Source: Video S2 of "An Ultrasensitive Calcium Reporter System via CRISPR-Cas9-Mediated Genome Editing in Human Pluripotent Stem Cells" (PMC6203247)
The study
The authors used CRISPR-Cas9 to insert the calcium sensor GCaMP6s at the AAVS1 safe harbor locus of H9 human embryonic stem cells, differentiated these cells into cardiomyocytes, and tested whether the sensor can be used to characterise cardiomyocyte function, with and without the β-adrenoreceptor agonist isoprenaline.

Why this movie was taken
It is the no-drug fluorescence recording, one of a set of bright-field and fluorescence videos at 0, 1 and 10 µM isoprenaline. Single panel, fluorescence microscopy of a field of knockin-derived cardiomyocytes. Green is GCaMP6s, expressed constitutively and brighter when intracellular calcium rises. The black side bands are not part of the image. The printed clock appears to read hours:minutes:seconds:frames (about 25 frames per second) and runs from 0 to about 11.8 s. No scale bar is visible in the frames.

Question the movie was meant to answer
Does GCaMP6s fluorescence in these cardiomyocytes change over time without drug, and if so, how much, how often and where in the field?

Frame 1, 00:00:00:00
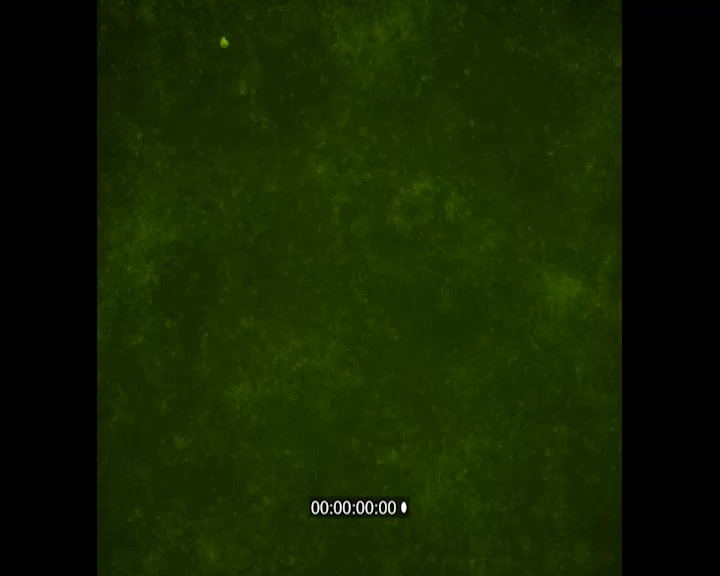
These are cardiomyocytes derived from H9 human embryonic stem cells, which form a sheet and carry GCaMP6s at the AAVS1 locus. In cardiomyocytes generally, each action potential opens L-type calcium channels, and the entering calcium triggers further release from the sarcoplasmic reticulum through ryanodine receptors. Calcium then binds troponin C to start contraction, until SERCA and the sodium-calcium exchanger clear it. Stem-cell-derived cardiomyocytes are immature and often fire spontaneously, and gap junctions can spread each beat between neighbours. GCaMP6s brightens as calcium binds its calmodulin domain, but it releases calcium slowly, so its signal outlasts the true transient. With no isoprenaline, this recording tests whether the cells cycle calcium on their own, how often, and how synchronously.

At this moment the cells are probably at or near resting calcium, between beats: GCaMP6s is dim throughout the sheet, with no bright region or wavefront. One frame cannot prove this, because sensor level and calcium both set brightness. The faintly brighter patches could reflect thicker cell layers, more sensor or slightly higher calcium. A single compact bright body stands out, perhaps a rounded, calcium-overloaded or dying cell; if so, it should stay bright whatever its neighbours do.

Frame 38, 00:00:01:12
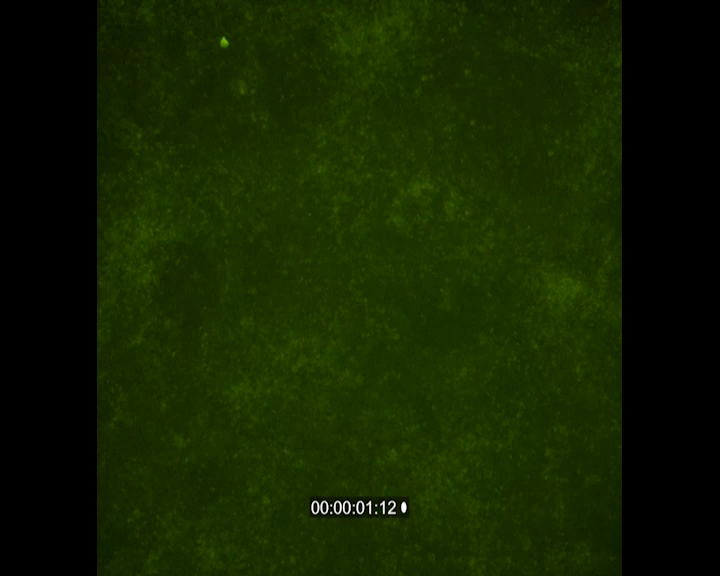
The cardiomyocytes stay at their calcium baseline for almost all of this first second and a half: GCaMP6s shows no sheet-wide rise and no single cell flashing. Only in the last tenth of a second, from about 1:10, does the signal creep up very slightly, and only in cells toward the corner of the sheet near the compact bright body; the opposite corner does not change. This rise is too small to see by eye, but its one-sidedness suggests that those cells are starting to take up calcium, since an encoding change should affect the whole sheet. Because GCaMP6s lets go of calcium slowly, a full-sized transient should have lingered for several tenths of a second, so a synchronous beat is unlikely to have gone unseen here. If these cells pace themselves, the pause between beats can last at least about 1.4 s.

The same patches remain faintly brighter, which fits fixed differences in cell thickness or sensor level better than local calcium release. The compact bright body also holds steady, but its independence is untested until its neighbours fire.

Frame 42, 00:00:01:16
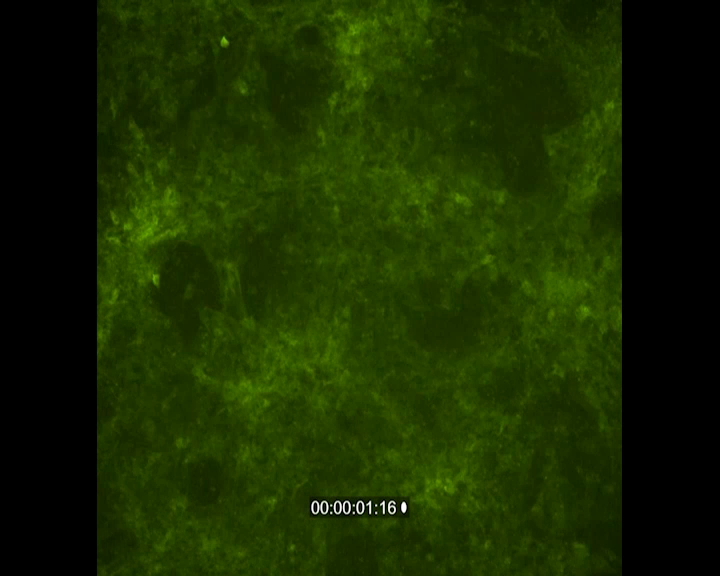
The cardiomyocytes fire together without isoprenaline, which argues against a quiescent sheet: GCaMP6s rises across nearly the whole field at 1:13, holds, then climbs again at 1:16. The recruitment is fast but not perfectly simultaneous. Cells near the compact bright body already reach about 58% of their 1:16 signal in the first step, against about 41% at the diagonally opposite corner, a lag of well under a tenth of a second. An action potential passing through gap junctions from that side, or from beyond the field, would produce this gradient, whereas calcium diffusing from cell to cell would be far slower. A slower calcium upstroke in the far cells is the alternative. In other human embryonic stem cell-derived cardiomyocyte sheets, conduction runs at about 35 to 120 mm/s (PMC5339708), but without a scale no speed can be given here. The signal moves in steps, perhaps because camera images are repeated in the video.

Patches that were faintly brighter at rest are among the strongest now, consistent with more sensor or thicker layers, and thin strands of cells beside a dark oval area brighten too. That oval and other dark areas barely respond; they may be gaps, non-cardiomyocytes or cells with little sensor. The compact bright body hardly changes, supporting its independence from the beating sheet.

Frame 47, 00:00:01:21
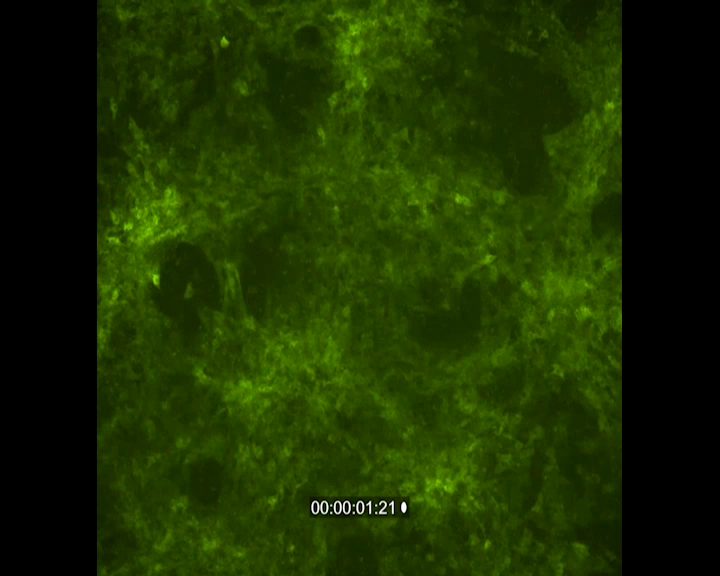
The cardiomyocytes are still in the rising phase of the same beat: GCaMP6s climbs further across the sheet at 1:18, then gains only a little more by 1:21, so the sensor is probably nearing its peak. The signal moves in steps with holds between them, which supports repeated camera images and limits timing to roughly a tenth of a second. The climb has lasted about 0.3 s since its first step at 1:13. Calcium entry and sarcoplasmic reticulum release may already be slowing, because GCaMP6s goes on filling its binding sites while free calcium is high. Slow release from immature stores could also stretch the rise.

The cells farthest from the compact bright body make up most of their small deficit in these steps, so the sheet converges on the same plateau. The strands beside the dark oval brighten with the sheet. A small body inside the oval gains most of its signal now, slightly behind the sheet, and is perhaps an isolated or overlying cell weakly coupled to it. The rest of the oval stays dark, favouring a gap or cells lacking much sensor. No clear contraction is resolved.

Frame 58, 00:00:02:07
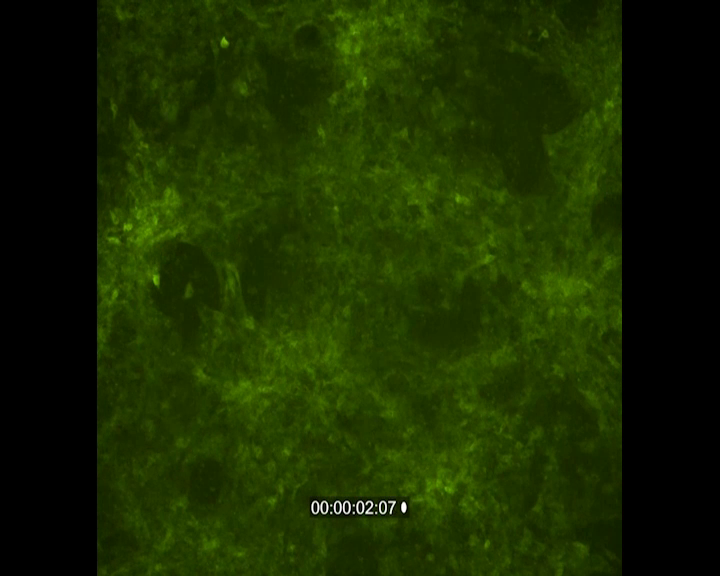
The cardiomyocytes pass the peak of this beat and begin to clear calcium. GCaMP6s stays near its maximum from 1:21 to about 2:00, then falls across the whole sheet through 2:07, confirming that the earlier slowing was the approach to the peak. The fall is gradual, unlike the abrupt onset. SERCA is probably refilling the sarcoplasmic reticulum while the sodium-calcium exchanger expels calcium, but GCaMP6s releases calcium slowly, so free calcium has probably fallen further than the signal suggests. This decay therefore cannot be read directly as pump speed.

The strongest patches dim in parallel with the rest and no trailing edge crosses the sheet, so recovery looks as synchronous as activation. The strands beside the dark oval and the small body inside it remain visible, so the sheet is probably not yet back at baseline. The compact bright body persists while its neighbours fade, again fitting a cell outside the beat. No second rise interrupts the decline.

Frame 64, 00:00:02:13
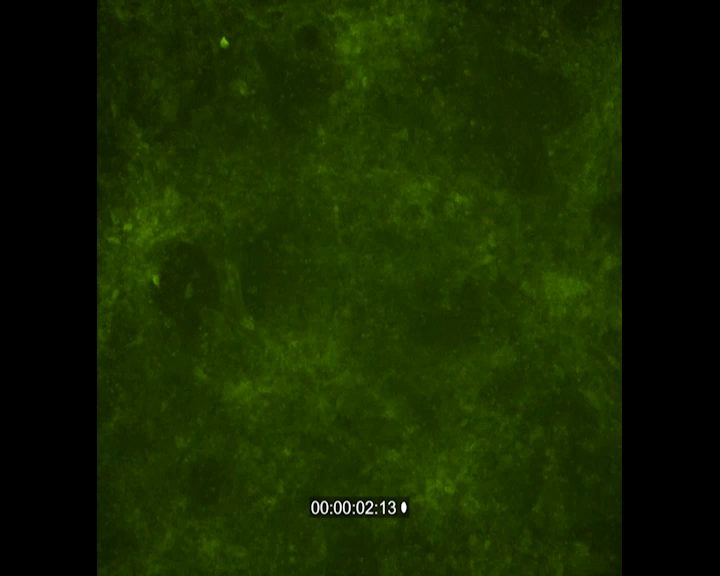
The cardiomyocytes keep clearing calcium: GCaMP6s falls across the whole sheet in small steps from 2:08 to 2:10 and again at 2:13. Steps about a tenth of a second apart fit the repeated camera images suspected earlier, so the underlying decline is probably smooth. About 1.0 s after onset nearly half of the rise is gone or more, and the signal is still falling, making the decay clearly longer than the rise. SERCA and the sodium-calcium exchanger are probably lowering calcium, though slow unbinding from GCaMP6s may account for much of this tail.

The strongest patches lose the most signal and the strands beside the dark oval fade with them, as expected if cells with more sensor, or thicker layers, share one transient. The small body inside the oval lags, passing half-decline about 0.13 s after the sheet, and so do a few dim cells around the largest dark area. Slower calcium removal, a longer action potential or heavier sensor load could each explain them. A patch near one edge of the sheet stays relatively bright, mainly because its resting signal is high. The compact bright body again outlasts the beat. No cell re-fires, so there is no sign of an early afterbeat.

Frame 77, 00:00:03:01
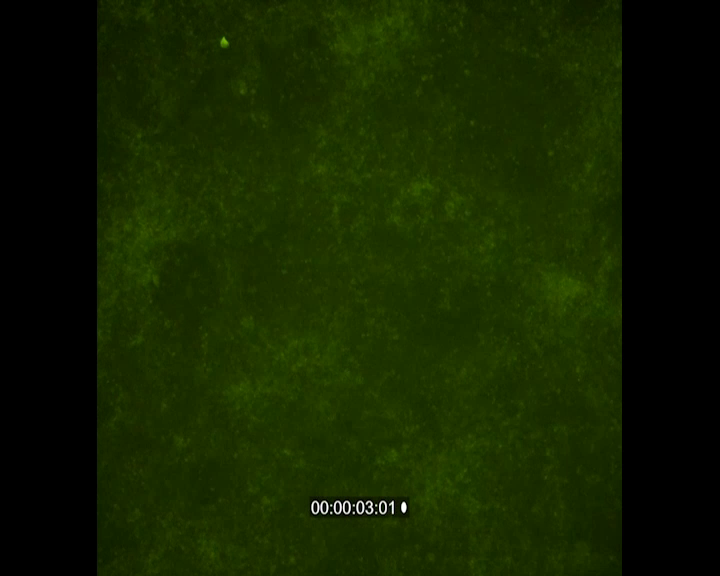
The cardiomyocytes have nearly completed calcium removal and return close to their resting state. GCaMP6s keeps falling across the sheet until about 2:24, then loses only a little more by 3:01, roughly 1.5 s after onset, when about a tenth of the rise remains. This flattening tail is expected as SERCA and the sodium-calcium exchanger bring free calcium back toward diastolic levels, with slow unbinding from the sensor probably stretching the last part.

The strands beside the dark oval and the small body inside it almost disappear. Having risen and faded with the beat, slightly late, that body is more likely a live cell than fixed debris. A small bright cell on the oval's rim stays visible longest, mainly because its signal rose so far: as a share of its own rise it falls about as other cells do. The patch near the sheet's edge dims too but stays faintly visible, favouring a higher resting signal over failed clearance. The compact bright body remains bright. No cell re-fires, so the sheet is entering diastole; beat rate still needs a second transient.

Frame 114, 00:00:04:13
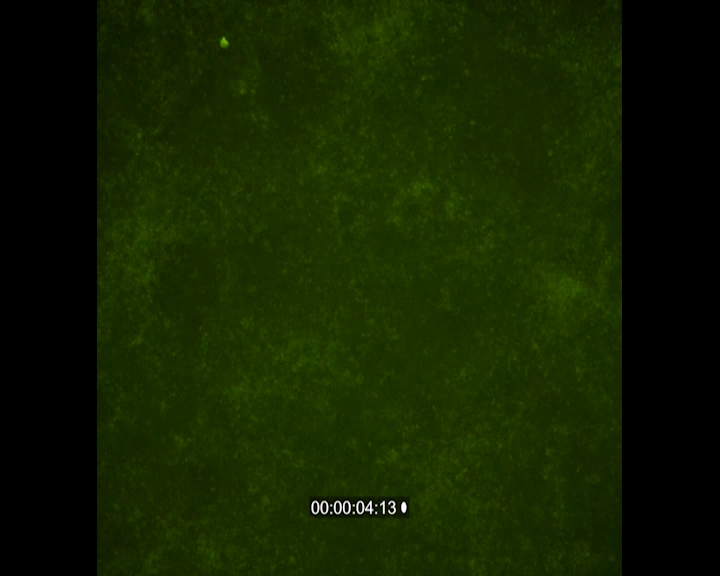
The cardiomyocytes stay in diastole: GCaMP6s loses the last tenth of the transient after 3:01, mostly by about 3:20, then holds at a low level across the sheet through 4:13, with no second beat and no local flash. This remaining fall is probably the end of calcium removal and of the sensor's slow unbinding, so the transient was essentially over about 2 s after onset.

No new transient appears in the 3.0 s since onset, so this beat-to-beat interval is longer than that, equivalent to fewer than about 20 beats per minute if the rhythm is regular. In stem-cell-derived cardiomyocytes generally, slow diastolic depolarisation, driven by pacemaker current and calcium cycling, sets the wait for the next beat. It could be under way here, but a calcium sensor does not report voltage.

The patch near the sheet's edge stays faintly brighter through the pause, supporting a higher resting signal over delayed clearance. Whether the beat was paced or a single event remains open.

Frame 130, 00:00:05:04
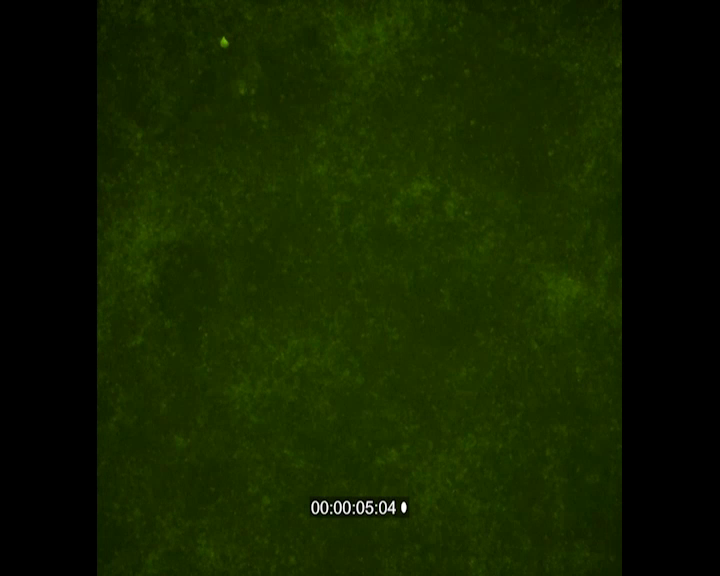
The cardiomyocytes remain in diastole to the end of this interval. GCaMP6s stays flat at its low level across the sheet from 4:13 to 5:03, and the brief softening of grain around 4:21 is video encoding rather than calcium. The flat signal suggests that calcium entry and leak are balanced by SERCA and the sodium-calcium exchanger, without a detectable slow build-up. At 5:04 the signal lifts very slightly, strongest in cells near the compact bright body and almost absent at the opposite corner, the same one-sided rise that preceded the first beat, so those cells may be starting to fire. Small local sarcoplasmic reticulum releases, which can help drive pacemaking in other cardiac cells, could still go unseen at this resolution.

About 3.6 s have now passed since onset, so the rate is no faster than about 16 to 17 beats per minute. That is slow compared with many stem-cell-derived cardiomyocyte cultures; weak pacemaker drive, cooling on the microscope or irregular firing could each explain it, and the frames cannot separate them. The patch near the sheet's edge and the compact bright body are unchanged, as expected of steady resting signals.

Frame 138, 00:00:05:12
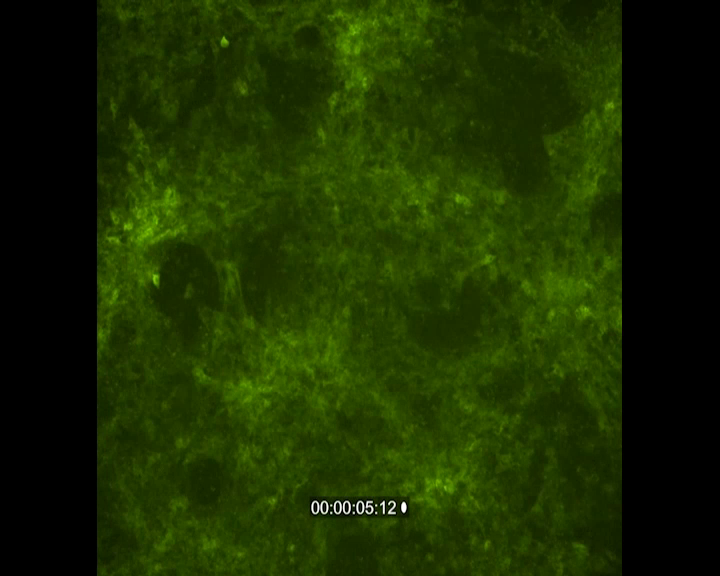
The cardiomyocytes fire a second time without isoprenaline, so the first transient was not a single event. GCaMP6s is close to baseline at 5:05, rises across the sheet at 5:06 and steps up strongly at 5:09 and again, less, at 5:12. Onset comes about 3.7 s after the first, equivalent to roughly 16 beats per minute, though one interval cannot establish regularity. No stimulus is described, so spontaneous pacemaker depolarisation probably brought some cells to threshold, opening L-type channels and triggering sarcoplasmic reticulum release.

As in the first beat, cells near the compact bright body lead and those at the opposite corner make up less of their rise in the first step. The repeat supports an excitation front that enters from the same side and crosses the field in under a tenth of a second, too fast to follow by eye; a slower upstroke in the far cells could contribute. Whether the pacemaker cells lie in that corner or outside the field is unknown. The same patches, the strands beside the dark oval and the small body inside it respond, the body again slightly late. The rim cell also brightens strongly from near invisibility. The dark areas stay dim and the compact bright body barely changes, strengthening its separation from the beat.

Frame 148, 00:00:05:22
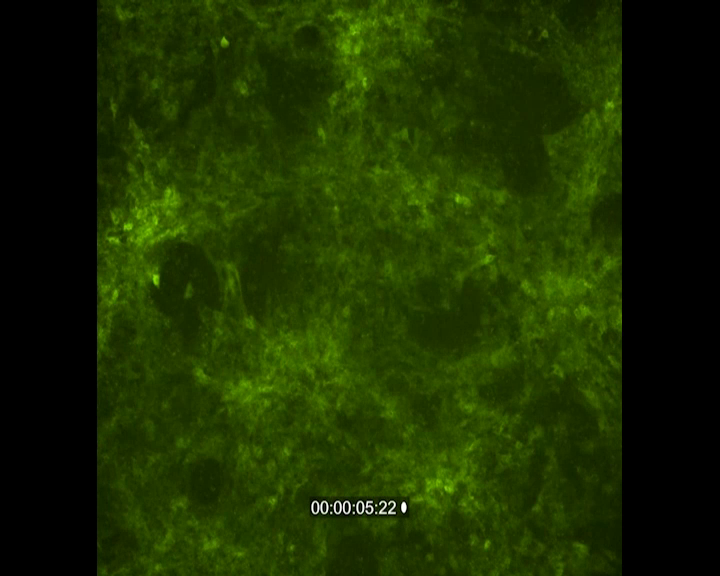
The cardiomyocytes complete the calcium rise of the second beat and pass its peak. GCaMP6s gains a little more from 5:12 to about 5:17, changes little to 5:19, and slips slightly by 5:22. The peak therefore comes about 0.4 to 0.5 s after onset, close to the first beat's timing, so the cells appear to repeat a similar release and clearance cycle. At this plateau, calcium entry and sarcoplasmic reticulum release are probably being overtaken by SERCA and the sodium-calcium exchanger, while slow sensor binding and unbinding flatten the top.

The late gain is uneven: the rim cell and the small body inside the oval brighten further, as do cells toward the corner farthest from the compact bright body. Those corner cells had the smaller first step, so their late gain fits a slightly later arrival of excitation; slower release or a different sensor load could add to it. Cell outlines also look crisper, but encoding and higher signal could cause that, so contraction remains unproven.

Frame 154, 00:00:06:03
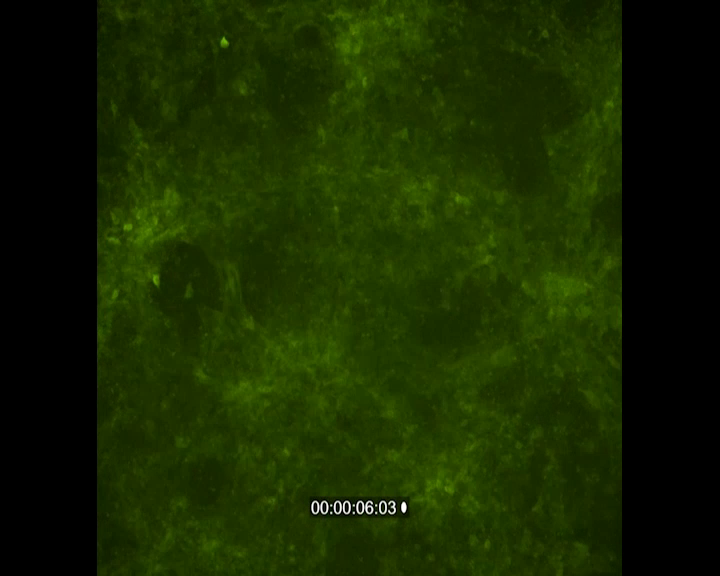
The cardiomyocytes move from the peak of the second beat into calcium clearance. GCaMP6s drops across the whole sheet at 5:23, again at 6:01 and again at 6:03. By about 0.9 s after onset roughly half of the rise is gone, much like the first beat at the same stage. This similarity suggests that SERCA and the sodium-calcium exchanger remove a similar calcium load each time, although slow unbinding from the sensor could mask modest differences. No trailing edge is visible: the cells that fired slightly later do not recover measurably later, so the small delay at onset is lost by the time of recovery.

The rim cell and the small body inside the oval remain relatively conspicuous while the strands and strongest patches fade. The rim cell does so mainly because its signal is so strong, since it loses the same share of its rise as its neighbours. The small body truly lags, here by about 0.13 s at half-decline, as in the first beat, as do a few dim cells around the largest dark area. Slower calcium handling or heavy sensor load, which buffers calcium, could explain it. The oval's outline and strands do not visibly shift, leaving contraction unresolved. The compact bright body stays steady.

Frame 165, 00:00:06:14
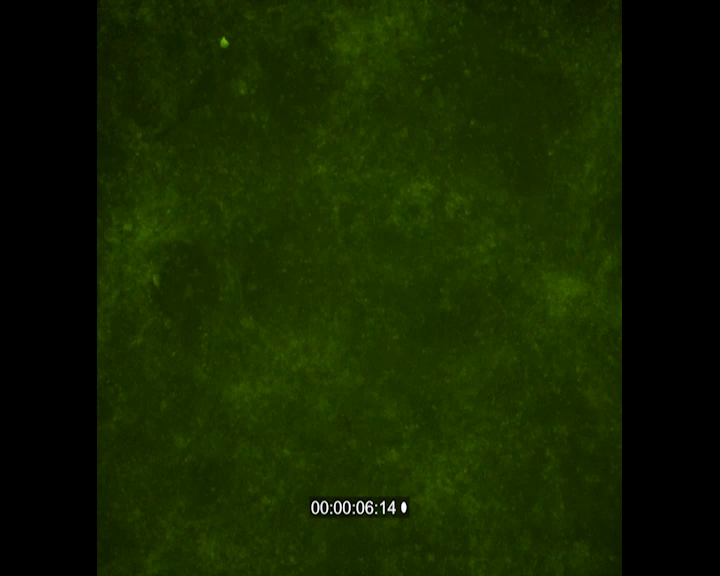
The cardiomyocytes finish most of the calcium clearance of the second beat. GCaMP6s barely changes between 6:03 and 6:05, then falls across the whole sheet in steps to 6:14, when less than a fifth of the rise remains, about 1.3 s after onset. The first beat took about as long to reach this stage, so SERCA and the sodium-calcium exchanger are probably handling a similar load in both beats, with slow unbinding from the sensor stretching each tail.

The strands fade with the sheet. The small body inside the oval is hard to see by the end because its signal is weak, yet it still holds a larger share of its rise than the sheet, roughly a quarter, so its slow recovery repeats. The rim cell is still visible, as it was late in the first beat, but this reflects its very large rise: its remaining share is close to that of the sheet. The patch near the sheet's edge again settles to a faint residual signal, and the compact bright body is unchanged. No cell re-fires during the decline, so no early afterbeat is seen.

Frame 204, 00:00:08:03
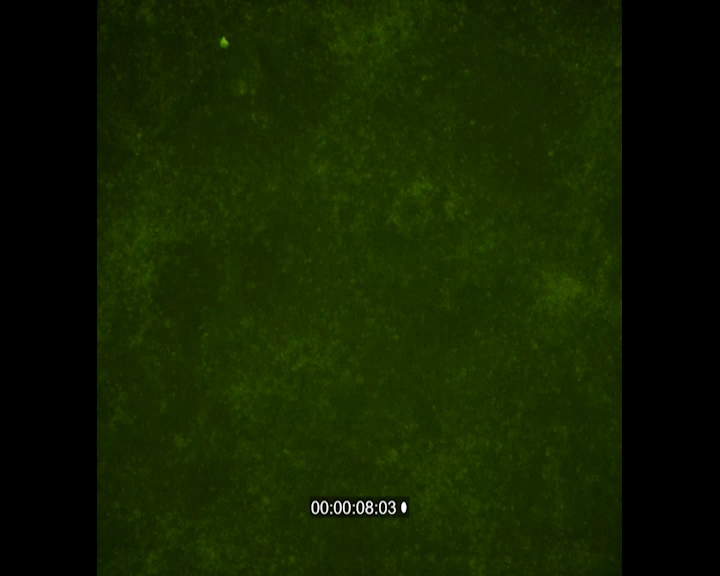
The cardiomyocytes finish clearing calcium from the second beat and settle back into diastole. GCaMP6s loses a little more signal across the sheet until about 7:02, then stays nearly flat to 8:03, with no new transient or local flash. The tail ends about 1.8 s after onset and the signal returns to about its earlier resting level, so the calcium released in this beat appears to have been fully removed or re-stored, with no sign of diastolic build-up.

The rim cell is the last to fade into its surroundings, as expected of the cell with the largest rise, and by 8:03 it has recovered fully. The patch near the sheet's edge and the compact bright body keep their resting signals.

About 2.9 s have passed since the second onset, still shorter than the first interval of about 3.7 s. If the pacemaking is regular, a third beat should come near 8:24, which would test the rhythm.

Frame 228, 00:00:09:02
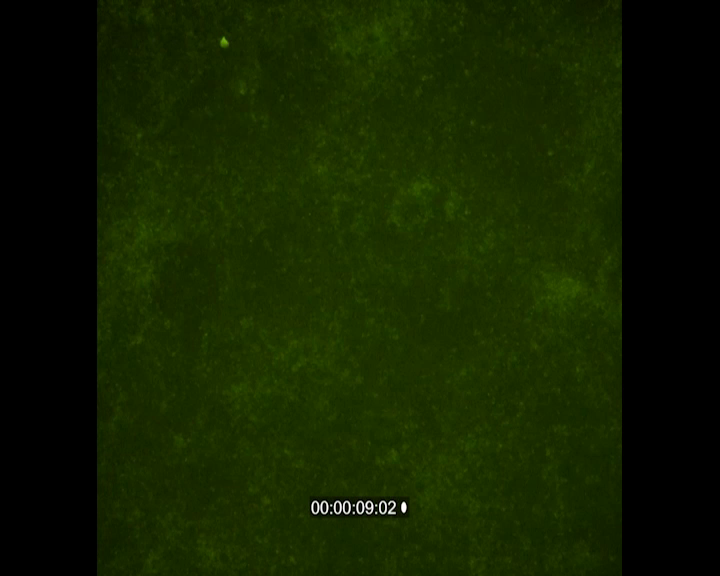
The cardiomyocytes remain in diastole slightly past the moment a strictly regular rhythm would have fired them. GCaMP6s stays flat at its resting level across the sheet from 8:03 to 9:02, with no new transient, no local flash and no gradual rise. A beat as large and long as the first two could not have been missed.

About 3.85 s have passed since the second onset, against a first interval of about 3.7 s. The excess of little more than a tenth of a second is close to the timing uncertainty at each onset, so this interval, slower than about 16 beats per minute, may still belong to a nearly regular rhythm. Small changes in the slope of pacemaker depolarisation or in firing threshold could delay a beat this much; a longer pause or a stop cannot yet be excluded. The patch near the sheet's edge and the compact bright body are unchanged.

